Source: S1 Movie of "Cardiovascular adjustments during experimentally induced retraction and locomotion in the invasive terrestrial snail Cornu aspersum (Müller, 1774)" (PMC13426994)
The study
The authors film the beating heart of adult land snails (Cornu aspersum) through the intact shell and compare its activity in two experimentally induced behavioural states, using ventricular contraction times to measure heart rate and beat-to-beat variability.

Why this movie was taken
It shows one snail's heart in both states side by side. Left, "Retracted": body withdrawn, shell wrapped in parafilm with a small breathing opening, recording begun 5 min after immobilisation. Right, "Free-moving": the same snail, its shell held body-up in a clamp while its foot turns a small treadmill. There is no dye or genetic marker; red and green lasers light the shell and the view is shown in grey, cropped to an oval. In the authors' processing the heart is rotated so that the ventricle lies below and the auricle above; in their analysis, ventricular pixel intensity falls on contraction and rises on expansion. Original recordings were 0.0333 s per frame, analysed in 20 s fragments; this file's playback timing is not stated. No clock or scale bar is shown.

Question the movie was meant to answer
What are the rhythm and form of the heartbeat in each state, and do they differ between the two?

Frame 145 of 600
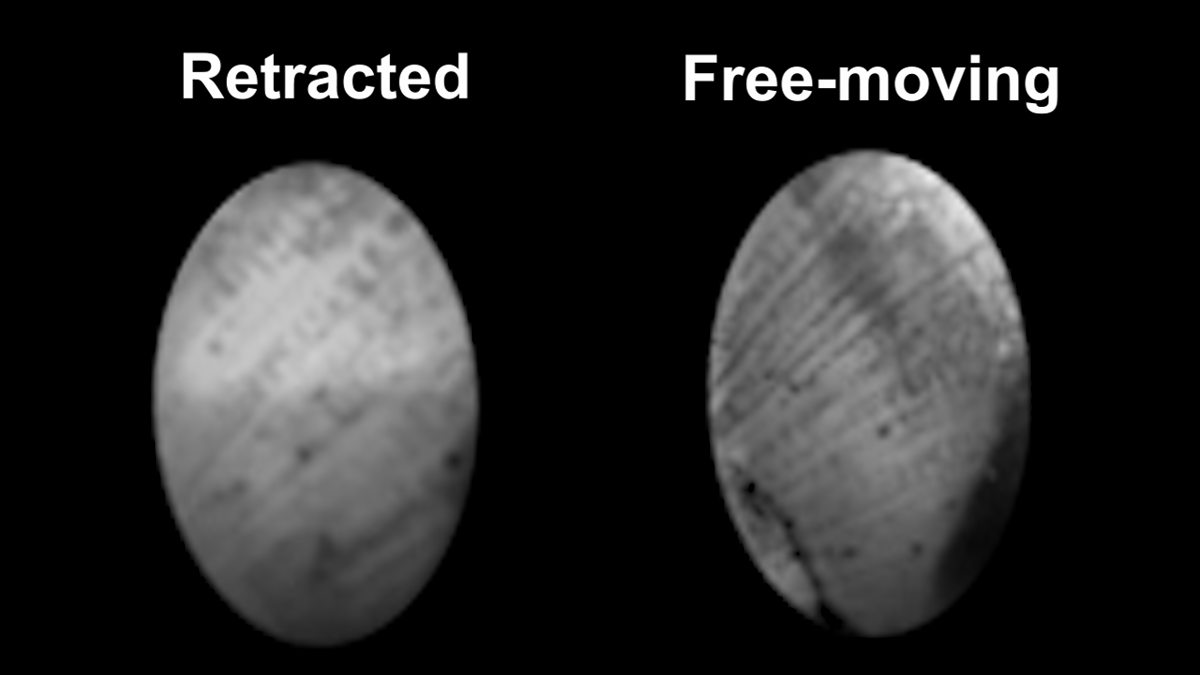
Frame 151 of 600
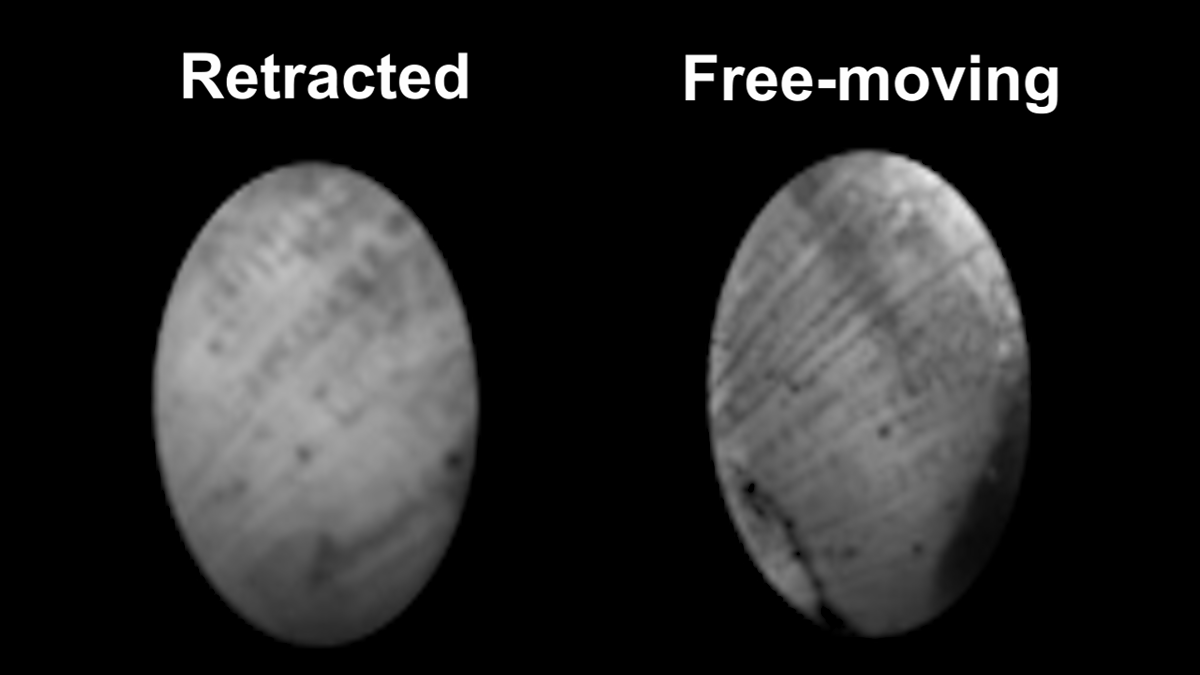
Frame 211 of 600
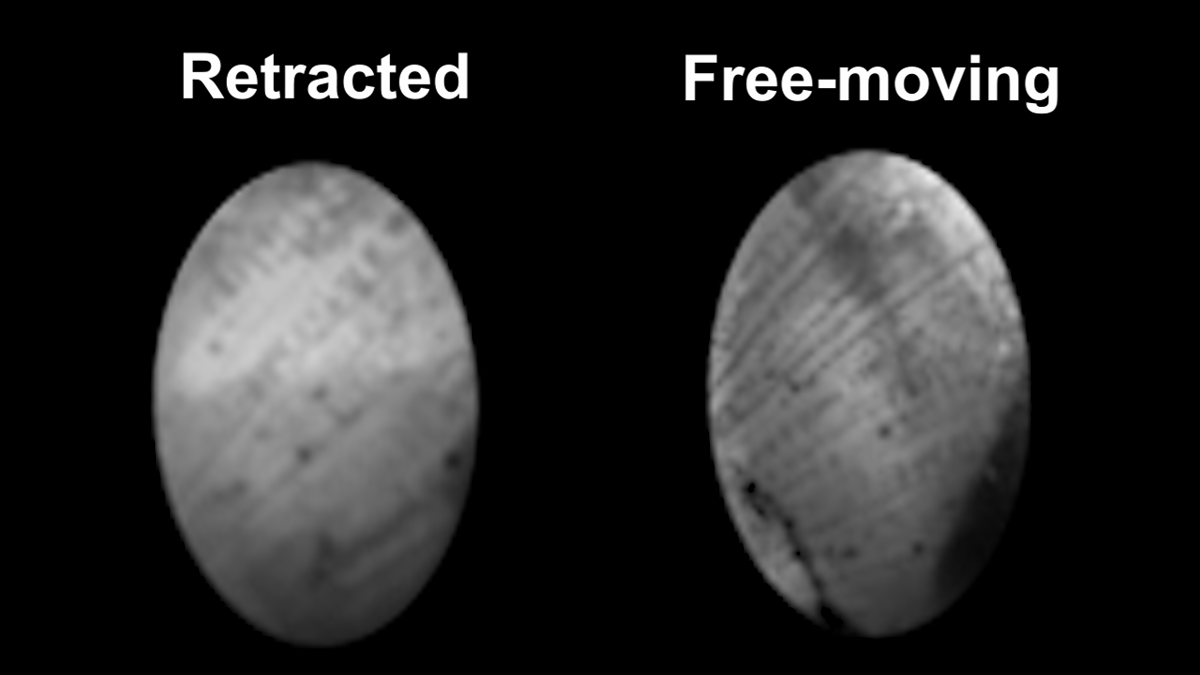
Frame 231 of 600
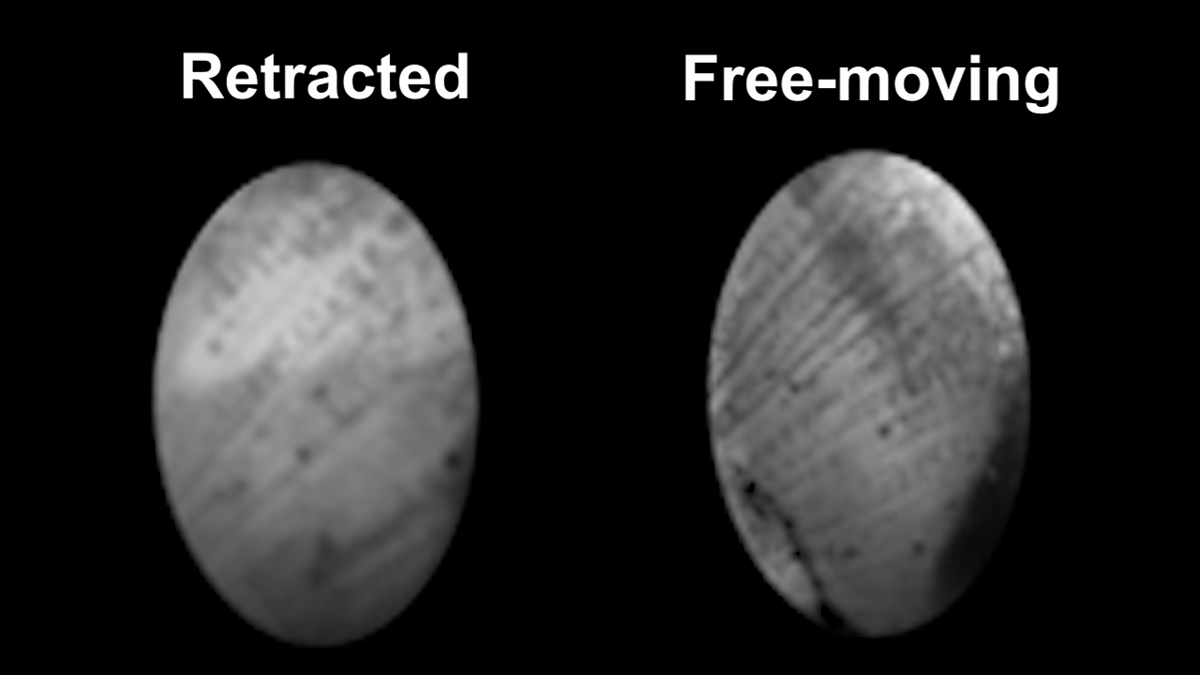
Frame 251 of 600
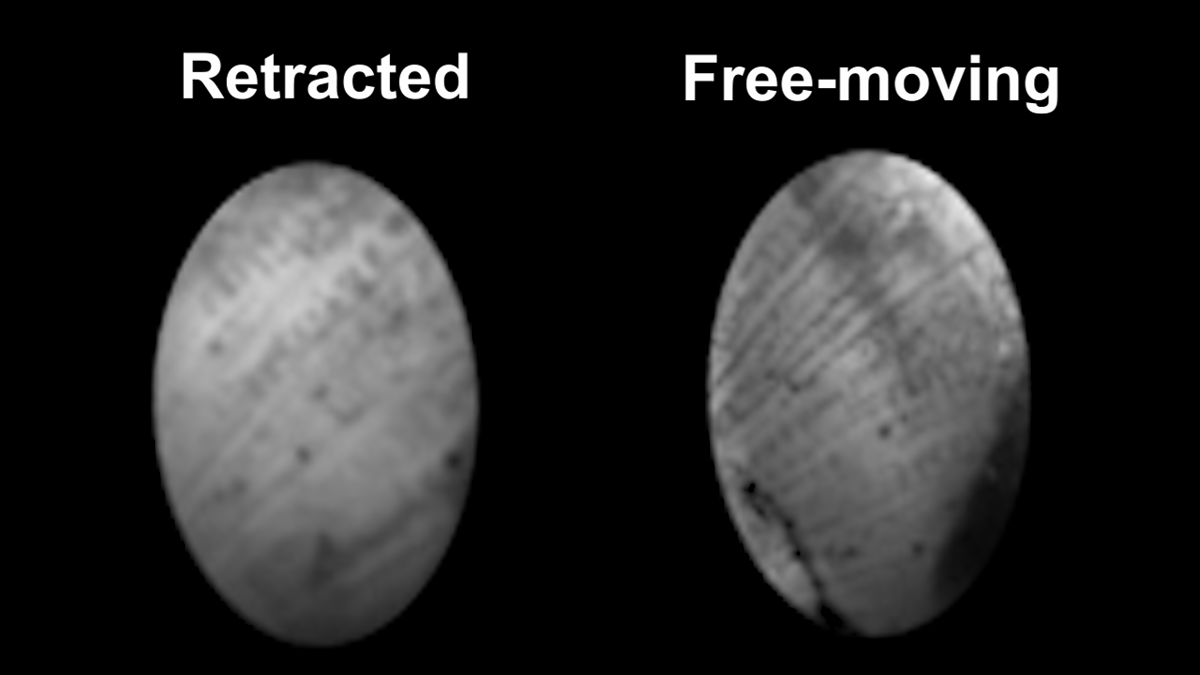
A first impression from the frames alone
The two long pauses begin from opposite auricular states. In the first long pause (about frames 154 to 186) the auricular flank is at its darkest, so the auricle probably starts well emptied. In the second (about 238 to 344) the same flank stays light from the start, so the auricle probably keeps much of its hemolymph. The longer delay comes with the fuller auricle. In molluscan hearts stretch generally promotes beating, so simple underfilling of the auricle, or a stretch trigger reached late, does not explain both pauses. This points (inference) to pacemaker or neural timing that is partly independent of auricular filling, or to two kinds of pause.

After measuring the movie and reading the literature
Snail heart pauses not set by auricle state
Two long pauses in one withdrawn snail's heartbeat do start with different amounts left in the receiving chamber (auricle), but for each pause there is an ordinary beat in the same film with nearly the same starting state and no pause, so the contrast alone neither explains the pauses nor shows two kinds.

What cannot be tested comes first: the film has two pauses in one snail, no nerve or muscle recording, and brightness instead of volume. No cause can be assigned.

Each beat begins when the auricle empties quickly into the ventricle and the boundary between them jumps toward the auricle. The ventricle then contracts slowly, the boundary drifts back and the auricle refills. Twice the ventricle fills and then waits. From fill to 30% fall takes 20-27 frames in 6 of 6 ordinary beats, but 50 in the first pause and 123 in the second.

The first reader's contrast is real but overstated. In the first pause the auricular flank falls to 126 and stays dark. In the second it also dips, to about 145, recovers within about 15 frames and stays light. Shell texture does not move.

The other six beats weaken the contrast. Beat 86 starts like the first pause and beat 390 like the second, yet both contract after the usual wait. Across eight auricular regions the first pause lies inside the ordinary range in seven and the second in five, missing by less than one grey level elsewhere; none shows a relation between emptying and delay. Against this, both pauses sit at the extremes in left regions, and later in the wait the first pause is darker than every ordinary beat in seven of eight, partly because the pause itself holds the boundary. So timing not being set by auricular state is supported, weakly. Two kinds of pause, or neural timing, are not shown.

The chamber that waits is the ventricle, and its filling is a serious rival. Its rise is below every ordinary beat in three of five regions for the first pause and four of five for the second. In S2, three of three small refills wait 73-85 frames and three of three large ones 22-27. But the first pause has an ordinary plateau in five of five, the S1 correlation depends on region, and in S2 refill size is confounded with speed and with auricular contraction.

The paper plots both pauses in its ventricular trace, marks the second, reports such pauses in four snails and lists filling, venous return and pericardial pressure as untested causes. It never plots the auricle. Mussel studies report optical arrhythmia and tie longer intervals to slower ventricular filling.

I conclude that this is a modest, real difference in where the boundary stopped, with variable ventricular timing of unknown cause. Regressing delay on both chambers in the other irregular snails would test it.

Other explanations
1. Lower VENTRICULAR filling delays systole, a ventricular stretch trigger not considered by the first reader (about 35%, raised after). For: the rise at filling is below every ordinary beat in 3 of 5 ventricular regions for pause 1 and 4 of 5 for pause 2; pause 2 also has the lowest plateau in 4 of 5. In S2, 3 of 3 small refills (5.0-6.5 units) wait 73-85 frames and 3 of 3 large ones (6.7-10.7) 22-27, with the size order kept in all three regions. Against: the shortfall in pause 1 is small (27.9 vs lowest ordinary 28.9 in the main region) and its plateau is inside the ordinary range in 5 of 5; the S1 correlation ranges from rho -0.06 to -0.91 by region; in S2 small refills are also about five times slower and lack an auricular contraction, and the waits counted from refill start include the slow filling.
2. Two kinds of pause (about 10%). For: different auricular traces and lengths. Against: one example of each, and near-matched ordinary beats for both.
3. Optical artefact or failed volume proxy (about 5%). For: slow drift; the flank reads a moving boundary, not volume. Against: static shell texture; contrast present in several regions.
Unresolved: a boundary ripple in pause 2 peaks at frames 251 and 299, near the 57-frame beat; only two peaks, so hidden auricular beats are not shown.

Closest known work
PMC13426994 (source, opened): same pauses, ventricular trace only; proposes filling and pericardial causes.
PMC6361212 (Nodularia mussel MRI; passages opened), nearest for mechanism: longer beat intervals attributed to reduced venous return taking longer to fill the ventricle. Differs: bivalve, foot movements, slow filling rather than a wait after filling.
PMC5155536 (Mytilus optical plethysmograph with MRI; passages opened), nearest for method: arrhythmia in 16.5% and arrest or restart in 18.7% of sessions; at intermediate rates ventricular contraction starts late after filling. Differs: bivalve; no relation of auricular state to pause length.
Left as new: only the beat-by-beat comparison of auricular state with delay, in one snail. Helix and Achatina papers cited by the source were not opened. Searches 16, 17, 18, 22, 23, 26, 31, 32 gave nothing closer; much older snail literature lies outside this library.

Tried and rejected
Shell shift: rejected. Duplicate frames: present throughout, single repeats, too short to create pauses. Auricular state as predictor of delay: no relation in 8 of 8 regions. The strong fill-amplitude correlation in one ventricular region (r = -0.89, n = 7) varied with region (rho -0.06 to -0.91): not claimed, but not excluded. My earlier statement that pause 1 is hardly underfilled is narrowed: its rise is below all ordinary beats in 3 of 5 regions, by a small margin, while its plateau is ordinary in 5 of 5. My earlier statement that both states lie inside the ordinary range is narrowed: 7 of 8 and 5 of 8 regions. Whole skipped beats: 160/57 = 2.8 and 85/57 = 1.5 cycles, so not for pause 1.

